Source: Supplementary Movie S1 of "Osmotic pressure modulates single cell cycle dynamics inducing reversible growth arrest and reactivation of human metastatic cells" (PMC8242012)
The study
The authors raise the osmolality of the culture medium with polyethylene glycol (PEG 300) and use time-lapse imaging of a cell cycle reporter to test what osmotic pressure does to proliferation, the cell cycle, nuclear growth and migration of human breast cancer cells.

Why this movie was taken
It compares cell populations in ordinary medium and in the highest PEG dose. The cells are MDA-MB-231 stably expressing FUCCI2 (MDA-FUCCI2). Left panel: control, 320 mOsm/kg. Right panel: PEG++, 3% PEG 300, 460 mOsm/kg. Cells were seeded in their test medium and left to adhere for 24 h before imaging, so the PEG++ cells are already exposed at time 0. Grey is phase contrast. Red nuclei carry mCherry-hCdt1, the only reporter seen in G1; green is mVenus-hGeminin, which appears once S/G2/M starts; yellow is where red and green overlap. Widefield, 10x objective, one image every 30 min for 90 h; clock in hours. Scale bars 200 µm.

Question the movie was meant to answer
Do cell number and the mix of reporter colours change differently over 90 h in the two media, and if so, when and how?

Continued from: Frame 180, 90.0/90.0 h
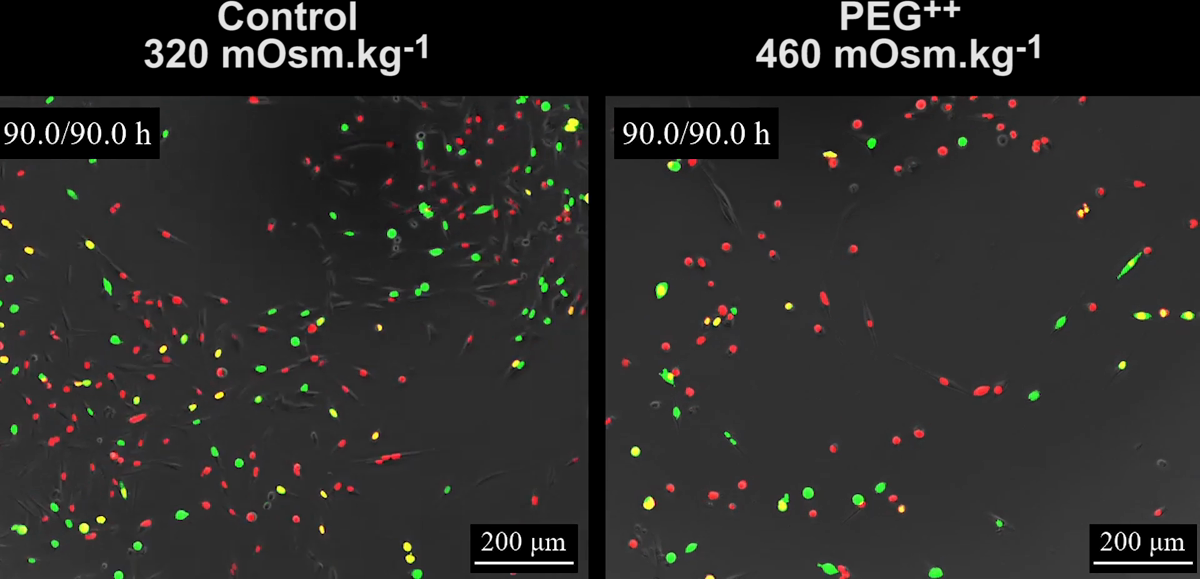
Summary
MDA-MB-231 cells report their own proteolysis. APC/C-Cdh1 keeps geminin low in G1 while hCdt1 accumulates. SCF-Skp2 removes hCdt1 in S phase, and APC/C destroys geminin from anaphase. Double-positive cells include G1/S cells, but some round up and divide, so hCdt1 removal is probably incomplete there.

Both populations start sparse, at about 55 to 60 labelled nuclei, with PEG++ leaning toward G1 (70% hCdt1-only against about 50 to 55%). PEG++ cells then leave G1 in a broad wave and keep pace in number to about 85 nuclei at 25 to 30 h, so raised osmolality does not block the cycle outright. After 30 h control keeps growing, to about 110 at 43 h, 170 at 66 h and 210 at 90 h, while PEG++ stays at 85 to 95. Control cells usually lose geminin within 1 to 2 h of rounding, though a few take about 3 h. PEG++ cells progress unevenly: some stay hCdt1-only for tens of hours, some hold geminin for 30 to almost 60 h, some stay round for hours, and others cycle on time. Followed nuclei move a median of about 9 µm/h in PEG++ and 16 µm/h in control. hCdt1-only nuclei look about a third larger by the end in PEG++ but unchanged in control.

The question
Yes for number, partly for the mix. Number diverges from about 30 h and ends nearly fourfold up in control and 1.5-fold in PEG++, where growth almost stops after about 25 h. The mix changes differently in time: PEG++ hCdt1-only cells fall from 70% to 35% at 25 to 30 h, below control, then return to about 60% by 43 to 48 h and stay there. Control falls from about 50% to 38% near 38 h and rises to 50 to 57%. The final mixes differ little because PEG++ cells are delayed both in G1 and in S/G2/M. One field per condition, unlabelled newborns, movement across the edge and no measured death rate limit the numbers.

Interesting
1. A PEG++ mother stays round until 8 h and divides. One daughter regains geminin from 10.5 h and loses it by 21 h without dividing; both sisters then stay hCdt1-only to 90 h. The lineage is visible; an abortive S-phase entry followed by quiescence is a guess. Test with PCNA, CDK2 activity and p21/p27 reporters, then restore normal medium.

2. Some PEG++ cells hold geminin very long: two from about 33 to 90 h undivided, and one from 47.5 h to a division at 79 h. Rounding is a poor sign of mitosis there, since a cell round for many hours respread. Two cells round for 12 to 15 h left without clear daughters, one as a single hCdt1-only body that later faded, probably slippage then death. Test with histone, tubulin and cyclin B reporters, a death marker, and another osmolyte such as sorbitol.

3. Control daughters of geminin-only mothers are often dark, while those of double-positive mothers often carry hCdt1. Inheritance may bias apparent G1 length. This is a tendency with exceptions. Test by quantifying hCdt1 in mother-daughter pairs alongside a PCNA reporter.

